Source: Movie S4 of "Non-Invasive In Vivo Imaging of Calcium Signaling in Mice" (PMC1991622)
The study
The authors made transgenic mice carrying GFP-aequorin targeted to the mitochondrial matrix, switched on throughout the body by crossing with PGK-Cre mice. Once supplied with its substrate coelenterazine, the reporter emits green light when it binds calcium. They test whether this light can be used to follow calcium from outside the living animal.

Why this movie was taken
It applies the method to drug-induced seizure. A 7-day-old, non-anaesthetised pup was injected i.p. with coelenterazine and, 2 hours later, with kainic acid (25 mg/kg) to induce seizure. Imaging began immediately after the kainic acid. Single panel, whole animal, bioluminescence only, with no video image underneath. Pseudocolour codes light emission (0.02–1.0 photons/pixel), from black/blue (low) to red (high); more light means higher mitochondrial calcium, although tissue depth and the animal's position also affect it. Each frame integrates 30 s; the printed clock runs from 0 to 1500 s. Stated resolution is 300 µm per pixel (may not equal the movie file's pixels); no scale bar.

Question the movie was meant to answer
Does mitochondrial calcium signal change across the body after kainic acid, and if so when, where and in what pattern?

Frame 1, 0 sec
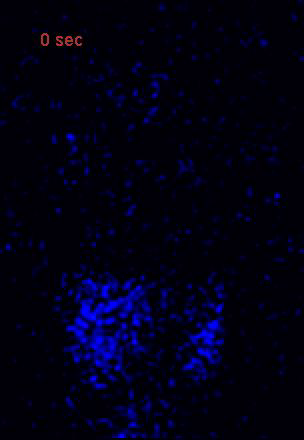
Nearly every tissue in this pup carries GFP-aequorin in the mitochondrial matrix. When a cell's cytosolic calcium rises, by entry through channels or release from the ER or sarcoplasmic reticulum, mitochondria near those sites take some of it up through the calcium uniporter, which helps match ATP production to work. Aequorin reports that uptake by emitting light, and each molecule spends its coelenterazine in doing so. Kainic acid activates kainate and AMPA-type glutamate receptors, depolarising neurons and driving them to fire together. Seizing circuits can then drive motor neurons, and the muscles they excite release sarcoplasmic calcium, so a seizure could raise mitochondrial calcium in brain, spinal cord and muscle alike.

Kainate has only just entered the peritoneum and probably has not yet reached the brain in quantity, so this frame is close to a baseline. The tissues emit weakly: two low-level, unequal patches flank a dimmer midline. They probably lie on the flanks of the trunk ahead of the hindlimbs, because a kainate-treated pup filmed with a body image in the same study carries a similar pair there. They may reflect working trunk or breathing muscle in this awake pup, or more coelenterazine near the injection site. Elsewhere, sparse photons barely exceed background, so no seizure-like signal is evident; deep tissue could still be active unseen.

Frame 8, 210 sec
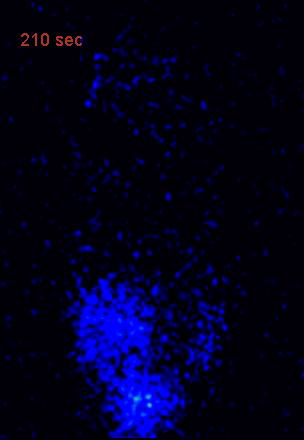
Mitochondrial calcium is probably rising in a restricted part of the body, while most of the pup stays near background. A midline source tailward of the two flank patches, faint by 30 s, strengthens over successive integrations and now holds the brightest emission. The flanks behave differently: both brighten together at 90 s and fall back by 120 s, a brief burst, and then one climbs more steadily to 210 s while its partner stays weak and diffuse. This uneven gain argues against a body-wide increase in coelenterazine supply.

The midline signal builds over minutes, so cells must be loading mitochondria repeatedly or continuously; a single twitch would not persist across 30 s frames. The 90 s burst, by contrast, could be one bout of movement by the awake pup, since it leaves little behind. Kainate absorbed from the peritoneum may be starting to excite spinal or brain circuits, with motor output adding muscle calcium. However, the midline source first appears at the field edge and shifts inward, so movement could account for part of its gain. Without a body image, the tissue remains uncertain, and this is not yet a clear seizure pattern.

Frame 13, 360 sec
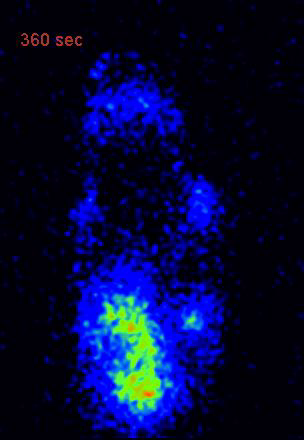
Calcium loading is now intensifying and recruiting separate body regions, as expected if kainate is driving seizure activity. The two strongest sources join by 300 s into one long axial band that is far brighter by 360 s, so I would no longer treat them as independent midline and flank sources. The weaker flank develops its own focus. A faint arc outlines the opposite end of the body from 240 s, one lateral patch emerges behind it around 270-300 s, and its partner is clear by 360 s, when a broad transverse band also switches on behind the arc within about one integration.

This layout probably represents lower trunk and pelvis, forelimbs or shoulders, and the front of the head, where a video-registered pup from the same study shows a similar band across the snout and eyes, ahead of the ears. Because the arc at the snout precedes the forelimb patches, recruitment does not march simply from tail to head. Motor neurons may be driving limb and trunk muscle, whose released calcium enters mitochondria; spinal cord could add to the axial band. The head signal could be brain or facial muscle. Local abdominal effects of kainate, or a posture shift, remain possible contributors, but staggered onsets in distant regions argue against simple movement or coelenterazine supply.

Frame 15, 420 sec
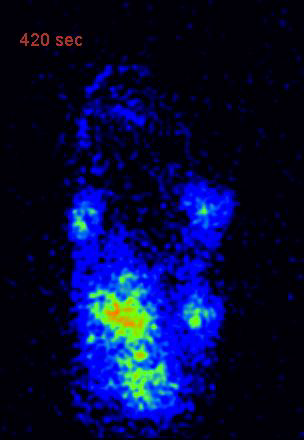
The pup's presumed forelimb or shoulder tissues are now loading calcium on both sides. The paired patches strengthen steadily through 390 s and each holds a bright focus by 420 s, while the weaker flank also gains. Muscle on both sides is probably receiving shared motor drive from spinal or brainstem circuits, since a limb shifting position would not readily brighten both.

Within the axial band, the peak moves from the tail-side end toward mid-trunk. Activity there may be spreading forward, but the fading end could also have eased, spent some of its reconstituted aequorin, or moved.

The presumed head behaves differently: its broad band has largely broken up by 390 s, leaving a weak, patchy rim. That suggests a brief burst, perhaps of facial muscle or brain, or a change in head position. Recruitment is therefore sustained in trunk and forelimbs, but not yet in the head. Brain activity too weak or too deep to detect remains possible.

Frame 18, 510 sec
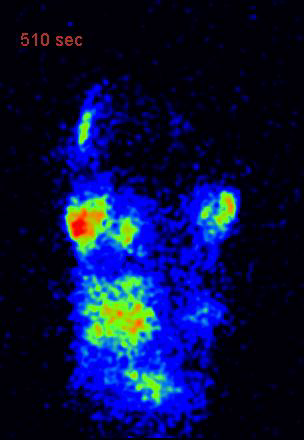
The strongest mitochondrial calcium loading has moved from the trunk to the presumed forelimb or shoulder region. Mid-trunk tissue peaks at 450 s, then eases into a broader, less intense area, while one forelimb patch climbs in every integration to become the body's brightest source. Its partner barely changes until 480 s, then brightens along its outer edge and plateaus. Both sides are still recruited, but this lag and unequal gain weaken my earlier suggestion of simple shared drive; side-biased motor bursts, or one limb lying better exposed, would fit.

A second focus appears medial to the stronger patch at 510 s, perhaps shoulder or chest muscle newly recruited. The weaker trunk flank fades meanwhile, through less drive, spent aequorin or a shift in position.

In the presumed head, the diffuse frontal band returns weakly at 450 s, so its first appearance was not unique, and then shrinks to a narrow streak on one side that brightens through 510 s. Superficial facial or neck muscle is likelier than brain for the streak, although a turned head could contribute.

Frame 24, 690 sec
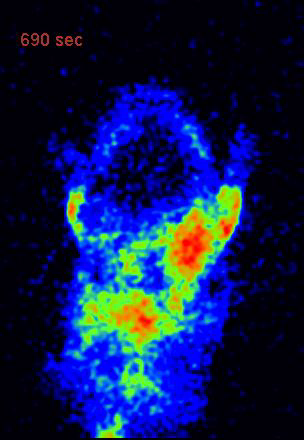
The strongest mitochondrial calcium loading crosses the pup's shoulder region from one side to the other. The dominant forelimb and its medial focus intensify through 570 s. By 600 s activity bridges the shoulders, and at 630 s the first limb has shrunk to a bright outer edge while chest and mid-trunk surge. The opposite shoulder peaks at 660 s, then eases slightly.

This reversal weakens my suggestion that one limb was simply better exposed. Spent aequorin could help dim the first side but cannot explain the second side's rise. Seizing circuits are probably shifting drive between motor pools, with muscle calcium following. The 30-90 s steps need not mean slow recruitment, because each frame sums 30 s: in a kainate-treated pup filmed at 2 s per frame in the same study, activity spreads from head to shoulders and along the trunk within about 6 s. The changing balance here may sum several such bursts. Both outer limb edges hold their places, so rolling is an unlikely sole cause, though twisting remains possible.

The head streak fades into a faint, two-sided rim around a dark centre, giving no clear brain signal. Dim forelimb-like extensions appear beside it by 690 s, supporting the limb reading of the outer edges. A small hind focus appears at the field edge at 690 s.

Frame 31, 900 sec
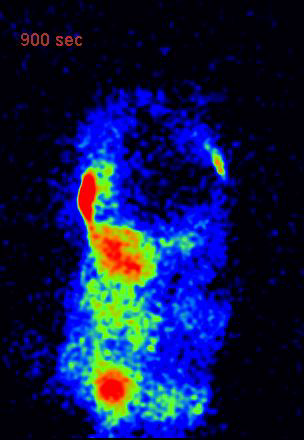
The pup's strongest mitochondrial calcium loading swings back to the forelimb side that led before 600 s and now extends along that side of the body. Overall emission peaks near 720 s with both ends of the trunk active. The opposite forelimb stays intense through 810 s, then shrinks to a sliver by 900 s. The first forelimb alternately brightens and fades before surging at 900 s, together with its shoulder and adjoining trunk. This return shows that tissue there still holds usable aequorin, so I would give depletion less weight in its earlier dimming. Dim paw-like extensions beside the head between 720 and 870 s support the forelimb reading.

Chest and mid-trunk weaken together at 750 s and recover by 780 s, which favours repeated bursts of motor drive over steady recruitment. Turning probably contributes too, as the dark head centre shifts at 900 s.

Hindquarter loading rises at 810 s, concentrates at the base of the hindlimb on the same side by 840 s, and lies further medially in the rump from 870 s. Either the limb moves or pelvic muscle takes over from limb muscle. Together with the forelimb, it suggests side-biased seizure output. A streak along one side of the head recurs from 750 to 840 s, and the head's centre brightens modestly at 780 s. Facial muscle or scattered light could explain both, so brain activity remains unproven.

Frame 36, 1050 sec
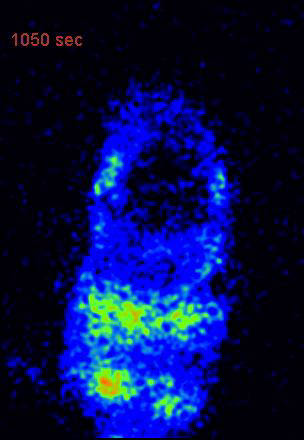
Seizure output to the front of the pup is subsiding, leaving weaker mitochondrial calcium loading in trunk and hindquarters. The leading side's shoulder is still intense at 930 s but loses more than half its displayed signal by 960 s. A fall within about one integration fits motor drive stopping and mitochondria clearing their calcium better than gradual aequorin loss, since mitochondrial calcium in working mouse muscle is reported to decay over seconds to tens of seconds (PMC6862566), though turning could add to it. The outer patch on that side dwindles more slowly.

The hind focus outlasts the shoulder, staying strong to 960 s before easing, so the two regions are not locked to one burst. Mid-trunk surges again on that side at 990 s, then settles by 1020 s into a dimmer band across both sides. With a weak opposite hind patch, this softens the side bias I proposed; the band is probably trunk or abdominal wall muscle.

The forelimb-like extensions beside the head have gone by 930 s, so the limbs have probably tucked in or fallen dark. The outer patches now sit on the rim of the dark head centre, and what remains of them could be a tucked forelimb, ear base, cheek or neck. Spent aequorin may contribute to the overall dimming.

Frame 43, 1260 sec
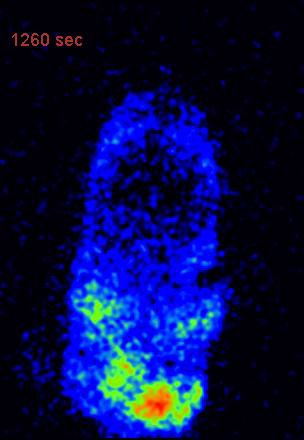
The pup's seizure output is recurring in bursts rather than winding down, and mitochondrial calcium loading keeps moving between body regions. The trunk band and the leading side's hind focus intensify at 1080 s. By 1110 s the opposite hindquarter flares too, then by 1140 s loading falls sharply in the first hindquarter and the opposite trunk. Both hindquarters can therefore be recruited, together or unequally, which further weakens the fixed side bias I proposed.

At 1170 s the head itself switches on within one integration: a broad band across its front and centre becomes about as bright as the trunk, while shoulders and hindquarters stay modest. By 1200 s that band has dimmed, and both shoulders or forelimbs and the sides of the head load calcium. Most of this collapses by 1230 s, leaving a weaker frontal band. The sequence corrects my reading that frontal output was subsiding and shows those tissues still held usable aequorin. With the shoulders quiet at 1170 s, light scattered from them cannot explain the band. Facial or jaw muscle, or forebrain, could produce it, and because the dark zone now lies further back, a changed head angle may help expose it. Brain activity is therefore possible but unproven.

The opposite hindquarter surges again at 1260 s, probably as motor drive returns to pelvic or hindlimb muscle, though twisting may contribute.

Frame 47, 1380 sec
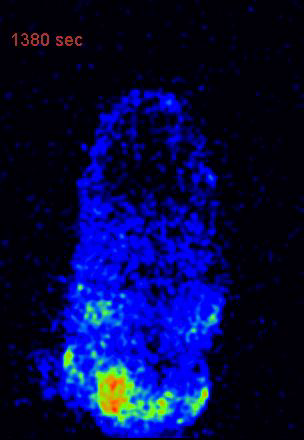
The pup's strongest mitochondrial calcium loading switches sides within the hindquarters. The hindquarter that surged at 1260 s stays intense at 1290 s, then falls sharply by 1320 s. Meanwhile a weaker focus already present on the other side flares to the body's peak and holds through 1350 s. Because both foci coexisted before the switch and the body outline barely moves, twisting is a less likely sole cause than I allowed. Seizing circuits are probably redirecting motor drive between pelvic or hindlimb muscle groups. By 1380 s the new peak eases while the tissue between the two sides partly recovers.

A small focus at that flank's edge appears at 1320 s, peaks at 1350 s and weakens, perhaps a contracting limb. Over the same integrations, one side of the presumed snout brightens, then drops to near background. Facial muscle could be firing in a brief burst, but shared timing does not prove shared drive. The head's centre stays dark, so brain activity remains unproven.

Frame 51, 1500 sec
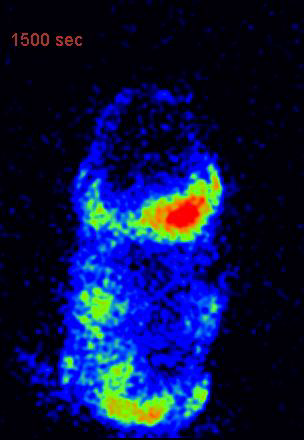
Seizure output is probably still recurring 25 minutes after kainate, and calcium loading now switches abruptly to the pup's presumed shoulder-neck region. From 1410 to 1470 s the hind focus spreads across the midline into a continuous pelvic band, so both hindquarters load together. A trunk patch on the side of the 1380 s focus brightens by 1440 s and persists. A thin streak at the head-neck edge, faint at 1440 s, strengthens at 1470 s with a weak patch at the opposite shoulder. Within one integration, tissue beside the streak flares to the body's peak and joins that patch, while the hind band eases but stays active.

Neck and shoulder muscles are probably receiving a sudden, unequal burst of motor drive; a video-registered kainate-treated pup from the same study shows paired loading at this level, just behind the ears. The steady outline and small precursors on both sides make movement alone unlikely, and the tissue clearly retains usable aequorin. Cervical cord could contribute. The head's centre remains dark in this interval, so the movie supports recurrent, shifting bursts that are probably mainly muscular but does not demonstrate brain activity. Without a vehicle-injected pup here, kainate's causal role remains an inference.

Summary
Aequorin in the mitochondrial matrix emits light when calcium that has entered the cytosol is taken up through the uniporter. Kainate excites neurons through kainate and AMPA-type receptors. Seizing circuits can then drive motor neurons, and the muscles they excite release calcium that their mitochondria take up. At 0 s the pup's tissues emit weakly, mainly from two patches on the presumed trunk flanks. Loading flickers at 90 s and builds to 210 s, then intensifies by 360 s along an axial band and spreads to the front of the head and to paired presumed forelimb or shoulder regions by 420 s. From 510 to 900 s the strongest loading crosses the shoulders and returns, with mid-trunk bursts and a hind focus; overall emission peaks near 720 s. The shoulder falls abruptly at 960 s, but a broad head band flares at 1170 s, shoulders follow by 1200 s, and the hindquarters exchange dominance between 1260 and 1350 s. At 1500 s the shoulder-neck region flares while pelvic tissue stays active. Muscle is the likeliest main source, although no body image in this movie identifies the tissues.

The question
Partly. Mitochondrial calcium signal clearly changes across the body: outside the weak flank patches it is near background at 0 s, rises over the first minutes and is strong and multifocal by 360-420 s. It then continues as recurrent bursts that shift along the body and between sides, as the frames at 690, 1260 and 1500 s show, with no sign of ending by 1500 s. Both sides are often active but unequal. A video-registered recording from the same study, about 50 min after kainate, supports the layout: trunk flanks, shoulders behind the ears, and a band across the snout and eyes. The movie does not settle which tissues respond, whether the brain is active, or whether kainate is the cause, because it has no body image, electrical recording, pre-drug period or vehicle control. Posture and remaining reconstituted aequorin also affect brightness.

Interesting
First, the head's centre is usually dark while its rim emits (690, 1260, 1500 s), yet a broad band crosses the front of the head at 360 and 450 s and, most strongly, at 1170 s. Facial or jaw muscle, or forebrain, could produce it, or a changed head angle could expose it. The usual darkness may mean that little coelenterazine reaches the brain, or that overlying tissue absorbs its light. The pattern is clear, the cause uncertain. Delivering coelenterazine into the ventricles, and discharging aequorin in excised brain, would help separate these.

Second, dominance passes between regions over 30-90 s (570-660 s, 1290-1350 s). The 30 s integration hides what happens faster: in the recording at 2 s per frame, one burst spreads from head to shoulders and trunk within about 6 s. The shifts may therefore sum several fast bursts whose balance changes, as seizing networks favour different motor pools or muscles fatigue. I am moderately confident the shifts are physiological. Simultaneous EEG, limb EMG, infrared video and 1-2 s integrations would test this; blocking neuromuscular transmission, with ventilation, would show how much light comes from muscle.

Third, the flank patches visible at 0 s have counterparts in similar positions at 420, 1260 and 1500 s, and a similar unequal pair persists between bursts in the later recording. They may mark a fixed tissue with high resting calcium uptake, good coelenterazine supply or shallow depth; breathing muscle such as the diaphragm is a guess. Confidence in the recurrence is moderate, in the tissue low; pre-drug imaging, vehicle controls and imaging of dissected organs would help.

